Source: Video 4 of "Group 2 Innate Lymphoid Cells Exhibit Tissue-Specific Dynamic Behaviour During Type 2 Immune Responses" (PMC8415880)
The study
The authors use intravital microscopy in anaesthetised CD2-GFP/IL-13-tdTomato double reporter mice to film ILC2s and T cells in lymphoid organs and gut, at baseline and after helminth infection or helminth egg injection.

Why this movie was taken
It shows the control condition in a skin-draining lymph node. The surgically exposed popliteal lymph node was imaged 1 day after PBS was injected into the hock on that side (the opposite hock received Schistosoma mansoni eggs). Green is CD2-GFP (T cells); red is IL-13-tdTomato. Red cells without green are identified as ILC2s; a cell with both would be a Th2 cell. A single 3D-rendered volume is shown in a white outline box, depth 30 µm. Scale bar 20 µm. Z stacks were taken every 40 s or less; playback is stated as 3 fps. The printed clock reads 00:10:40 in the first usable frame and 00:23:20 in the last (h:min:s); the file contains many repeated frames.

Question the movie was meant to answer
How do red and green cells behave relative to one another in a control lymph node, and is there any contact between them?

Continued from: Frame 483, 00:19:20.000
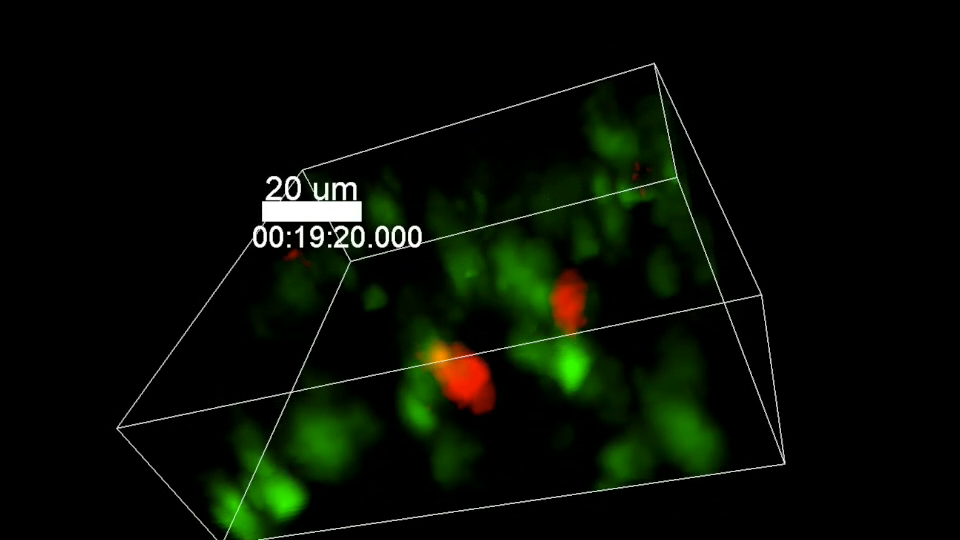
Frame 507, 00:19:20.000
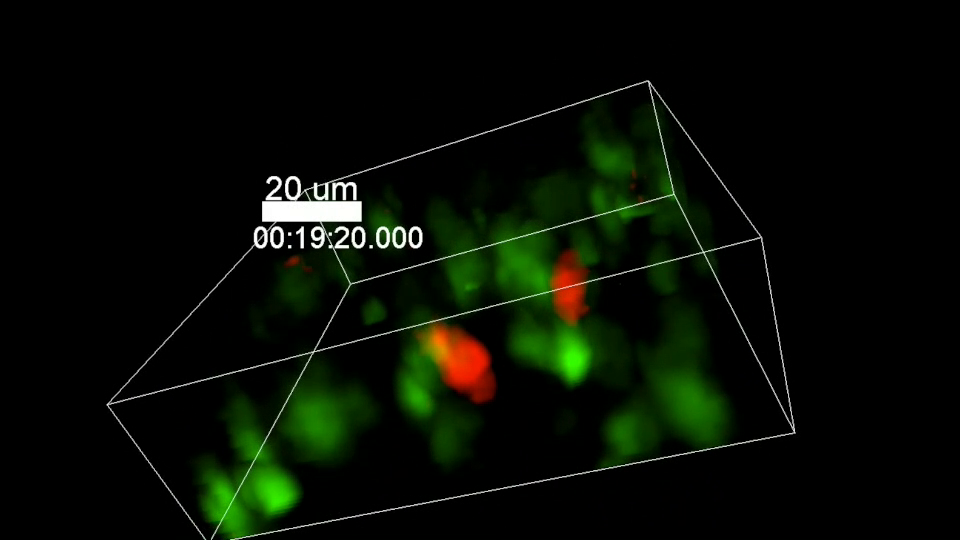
No biological time passes: the clock holds at 00:19:20 and the volume only turns further, so every changed outline is perspective rather than cell behaviour. The way the cells slid past one another during the tilt now gives their depths. The ILC2 body and the T cell beside it lie within about 3 µm of each other in depth, and the ILC2's centre is only about 7 µm from the T cell's midline, roughly what two touching cells would need. This is a true neighbour relationship, though a gap below resolution remains possible. The tapered tip may sit several micrometres off in depth, so the exact contact site is uncertain. The mixed signal, now a paler streak, still lies where the T cell's upper swelling crosses the tapered end, so it cannot be used to judge the interface.

At the second pair, the IL-13-positive object and bright T cell separate by roughly another micrometre in projection, to about 14 µm, with only a narrow, dim zone between their facing ends. Their centres differ by about 12 µm in depth, so they were stacked rather than side by side, which weakens the case for contact there. The object also borders a dimmer T-cell mass along its flank, so the bright cell may not be its only close neighbour.

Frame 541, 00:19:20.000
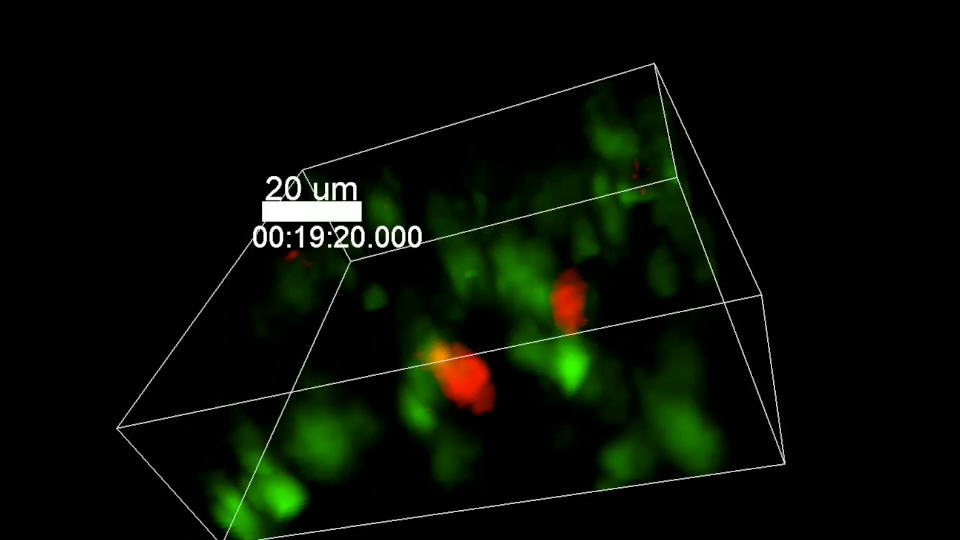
Neither the cells nor their relationship has changed, because the clock still holds at 00:19:20. The view first pauses, then starts to swing back from its most side-on angle. The ILC2 still borders the T cell as the direction reverses, so nothing seen from these angles separates them, though a gap below resolution is still possible. The mixed signal gathers again into a compact patch at the tapered end as the T cell's upper swelling crosses it in the line of sight, while the rounded body stays free of CD2-GFP. That reversal confirms that the patch depends on viewing angle and says nothing about the size or place of the interface.

At the second pair, the IL-13-positive object looks about 2 µm shorter and its centre lies roughly 1 µm closer to the bright T cell's, so their facing ends appear to meet again. This is less depth blur in view and projection, not renewed approach. The dimmer T-cell mass still borders the object's flank, so contact with either neighbour remains unresolved.

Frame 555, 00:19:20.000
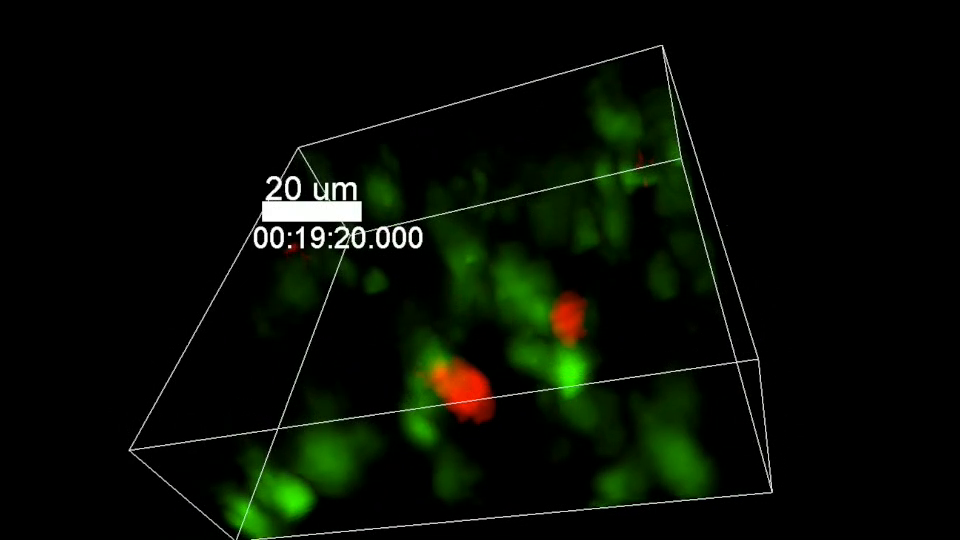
No biological time passes: the clock still holds at 00:19:20, and the volume keeps swinging back toward its original angle. The ILC2's tapered end again stays against the T cell, so nothing here weakens their apposition, though a gap below resolution would still be hidden. More of the T cell now emerges beyond the ILC2's tip, so CD2-GFP signal runs along both sides of the meeting point. This supports the earlier reading that the ILC2 meets the middle of one curved T cell, or the junction of two, rather than a free end. The mixed signal shrinks and dims as this happens, so much of it probably comes from overlap along the line of sight.

At the second pair, the IL-13-positive object looks about 2 µm shorter and its centre lies 1 to 2 µm closer to the bright T cell's, so their ends meet in projection. Perspective explains this, and contact there remains unresolved.

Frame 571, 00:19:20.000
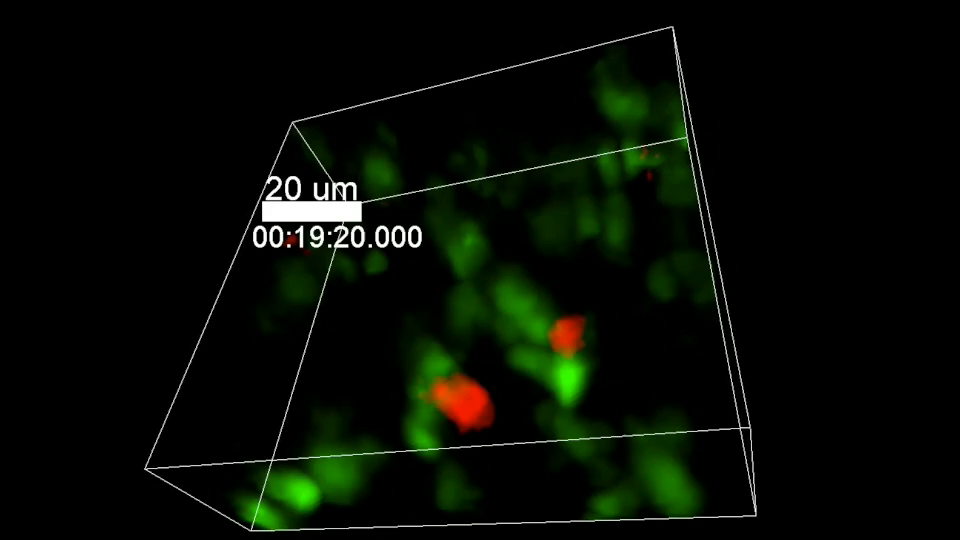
No biological time passes: the clock still holds at 00:19:20, and the view keeps turning back toward its original angle. The ILC2's tapered end stays against the middle of the curved T-cell signal, so their apposition again survives the change in view. The mixed signal fades to a trace at that end while the border stays closed. Most of it was therefore line-of-sight overlap, and its strength says little about how closely the membranes meet. A few faint IL-13-positive specks still cross the T cell beyond the tip, leaving a tether possible but unproven.

At the second pair, the IL-13-positive object looks about 2 µm shorter, and its centre lies roughly 2 µm closer to the bright T cell's, which is perspective rather than approach. The dimmer T-cell mass resolves again into two limbs with a dark cleft between them, one bordering the object and the other reaching the bright T cell. This strengthens the case for at least two T cells beside the object, though a single branched cell remains possible.

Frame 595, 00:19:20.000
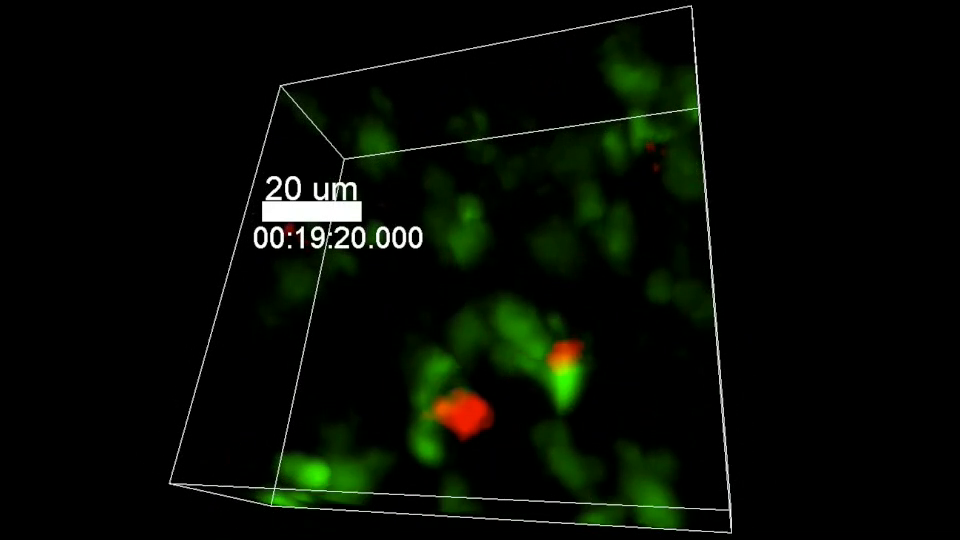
No biological time passes: the clock still holds at 00:19:20, and the view keeps returning toward its original angle. The ILC2's tapered end stays against the curved T-cell signal, with only a small zone of mixed signal, so the case for close apposition is unchanged.

At the second pair, the IL-13-positive object and the bright T cell stack up again along the line of sight. Their centres come about 3 µm closer in projection, to roughly 6 µm, and mixed signal returns at their border without either cell moving. This reproduces the dual signal seen before the tilt, so it again supports two overlapping neighbours rather than a Th2 cell, but it cannot establish contact. The cleft between the two T-cell limbs closes as well, showing how several T cells could pass for one from this angle. Conversely, a dark gap opens between the bright T cell and a dimmer one that had seemed to touch its tip, so that junction was probably projection too.

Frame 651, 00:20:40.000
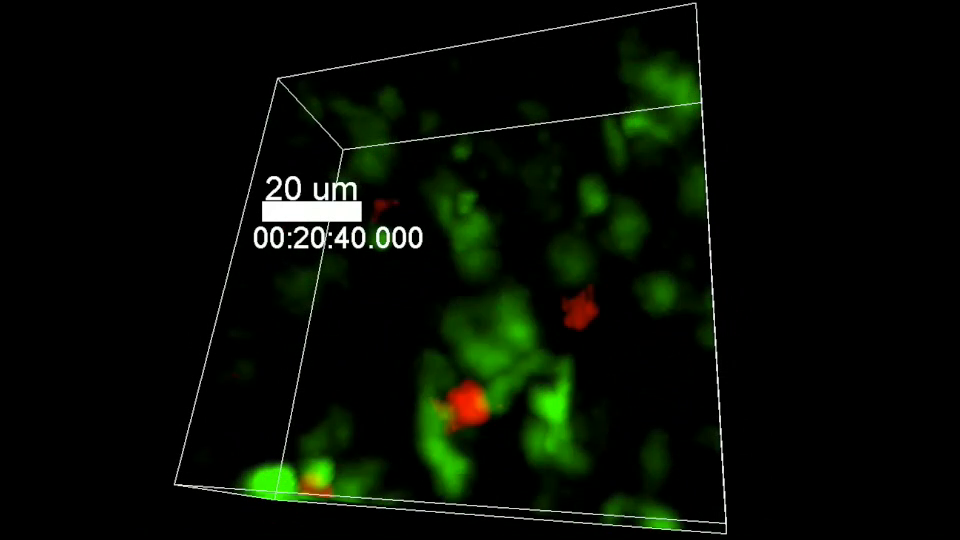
The ILC2 lets go of the T cell and then reaches back, so their contact is dynamic rather than a fixed adhesion. In the first 40 s it withdraws its tapered tip by about 5 µm and rounds up, opening a narrow dark gap and leaving a faint IL-13-positive speck on the T cell. In the next 40 s it extends two short prongs to the same flank, probably by actin-driven protrusion, while its body stays within about 2 µm. The speck fits a retained fragment or a tether too thin to see. The T cell lengthens along the ILC2, and a limb from the neighbouring T-cell mass reaches its opposite side, so it may now touch two T cells.

The second pair separates: the IL-13-positive object first stretches, its narrow end near the T cell, then moves clear, about 10 µm in 80 s. Free of CD2-GFP, it confirms that this was not a Th2 cell, and suggests a transient encounter.

A further IL-13-positive object appears beside a T cell at the near corner, probably entering the volume.

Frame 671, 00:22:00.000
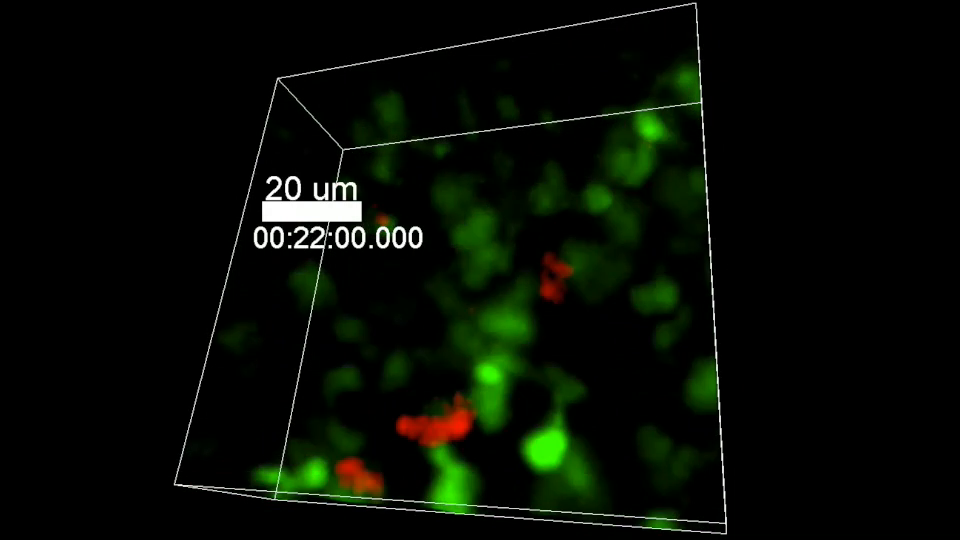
The ILC2 loses most of its side-on contact with the first T cell but stays linked end-on, while it spreads between two T cells. In the first 40 s that T cell draws in the part lying along the ILC2, by roughly 15 µm, and a second T cell's limb borders the ILC2's opposite end. The ILC2 then swings into a bar about 15 µm long, its centre moving 7 to 8 µm overall. The first T cell's body heads toward the volume's edge, its thin process, probably a uropod, still meeting the ILC2's side. The other end becomes spiky beside the second T cell, but apposition there is now less clear. Small IL-13-positive fragments stay beside the ILC2 as the T cell retracts, which weakens lasting membrane transfer.

Near the corner, the IL-13-positive object moves about 9 µm clear of its T-cell neighbour and lacks CD2-GFP, so it is probably another ILC2, not a Th2 cell. The bright T cell nearby crawls about 10 µm, rounding its body ahead of a thread-like tail, so T-cell motility is intact.

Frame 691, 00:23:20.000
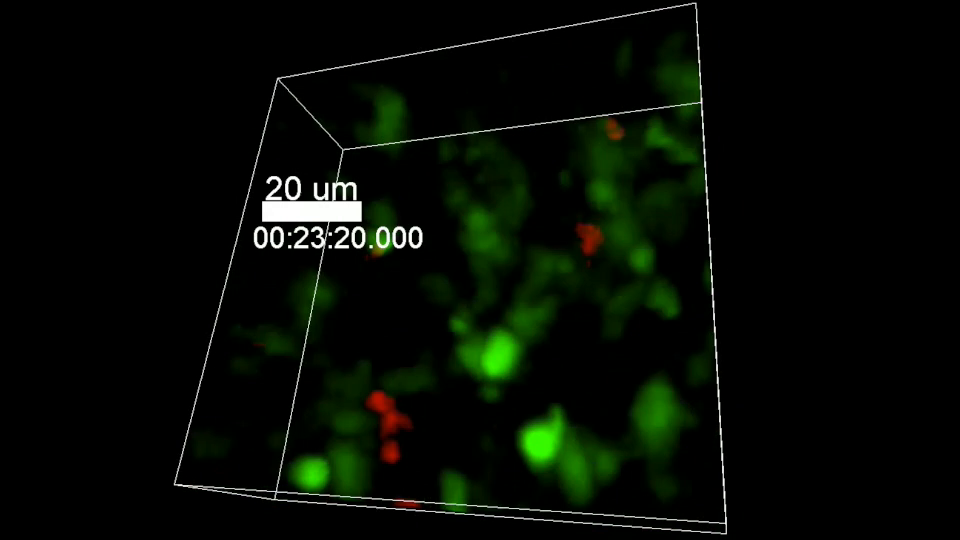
The ILC2 now breaks from both T cells, ending at least this bout of contact. In the first 40 s it narrows to a rod and shifts about 5 µm, opening a gap to the second T cell; the first T cell's process still nearly meets its end. That T cell then withdraws toward the volume's edge as the ILC2 moves another 5 µm and becomes a knobbly chain, leaving about 10 µm between them. The second T cell draws in its limb and rounds up. The chain's lowest lobe could instead belong to the near-corner object, which briefly overlaps CD2-GFP signal and then largely leaves the volume.

An IL-13-positive fragment briefly lies in the opened gap, not clearly on a T cell, which fits a shed piece or thin tether better than membrane transfer.

Another IL-13-positive object travels about 10 µm, while the bright T cell nearest the gap barely moves. Repeated apposition over roughly 12 minutes, with shape changes and breaks, therefore occurs without egg antigen. It resembles probing more than stable adhesion; signalling remains untested.

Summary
A lymph node keeps T cells moving through shared stroma, where they meet antigen-presenting cells and, more rarely, ILC2s, which other work shows can support T cells (PMC4148706). Here, without egg antigen, one IL-13-tdTomato-positive, CD2-GFP-negative ILC2 stayed among CD2-GFP T cells. From 10:40 to 14:40 it mostly remodelled in place, extending and retracting processes against a T-cell cluster while one neighbouring T cell crawled off. At 16:00 it had moved about 10 µm away; by 17:20 a T cell had stretched after it and the gap closed. T-cell signal surrounded it more broadly at 18:40, and the border narrowed to a tapered tip at 19:20. Between 19:20 and 20:40 a gap opened, then the ILC2 reached back. By 22:00 it lay between two T cells, and by 23:20 it was clear of both. A second IL-13-positive object, probably one that overlapped a dim T cell at 16:00 and left it by 17:20, overlapped a bright T cell at 18:40 and was clear of it by 20:40. Following cells between 40 s steps assumes their identities were kept, and distances are projected in an oblique view.

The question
The movie answers partly. IL-13-positive cells and T cells come close repeatedly and dynamically: the ILC2 abuts T-cell signal for much of 10:40 to 22:00, with breaks, changing partners or contact sites, and has separated by 23:20. This fits the authors' description of brief interactions. Closeness in one view is weak evidence, because the ILC2's outline placed at random nearby meets T-cell signal about half the time; the ILC2 did so at 18 of 20 time points, and the border was unusually broad at 17:20 to 18:40 and 21:20. The better evidence for contact is the 19:20 tilt: the ILC2 body and T cell lie within about 3 µm in depth and about 7 µm centre to midline, as touching cells would, although the mixed signal at the tip is mostly line-of-sight overlap. The second pair differs by about 12 µm in depth, so its contact is less certain. A gap below resolution cannot be excluded, nor can signalling be seen. One volume from one node cannot show how common such encounters are, or whether eggs change them.

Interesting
First, a T cell appears to follow the ILC2 (16:00 to 17:20), its tip keeping pace as the ILC2 moves, with no tissue drift to explain it. This could mean adhesion, attraction or a shared stromal path. In other lymph nodes, SLAM-family receptors gather at ILC2-T cell contacts and restrain IL-13 (PMC11176369), so such contacts could matter. Confidence is low to moderate. Track many pairs against randomised tracks, label stroma, and block LFA-1/ICAM-1.

Second, the ILC2 alternates between reshaping in place and moving, covering roughly 27 µm net in projection. This may be local scanning between relocations. I am fairly sure of the shape changes, less of their purpose. Faster 3D imaging with a membrane or actin reporter, with and without T cells or IL-33, would test it.

Third, small IL-13-positive specks or strands appear near the ILC2 and T cells (between 12:40 and 14:00, 16:00, 18:40, 20:40 to 23:20), at differing places. They could be tethers, shed pieces or thin parts of the cell falling below detection; lasting transfer looks unlikely. Confidence is low. Use membrane-targeted labels, higher-resolution imaging and sorted T cells checked for ILC2 membrane.

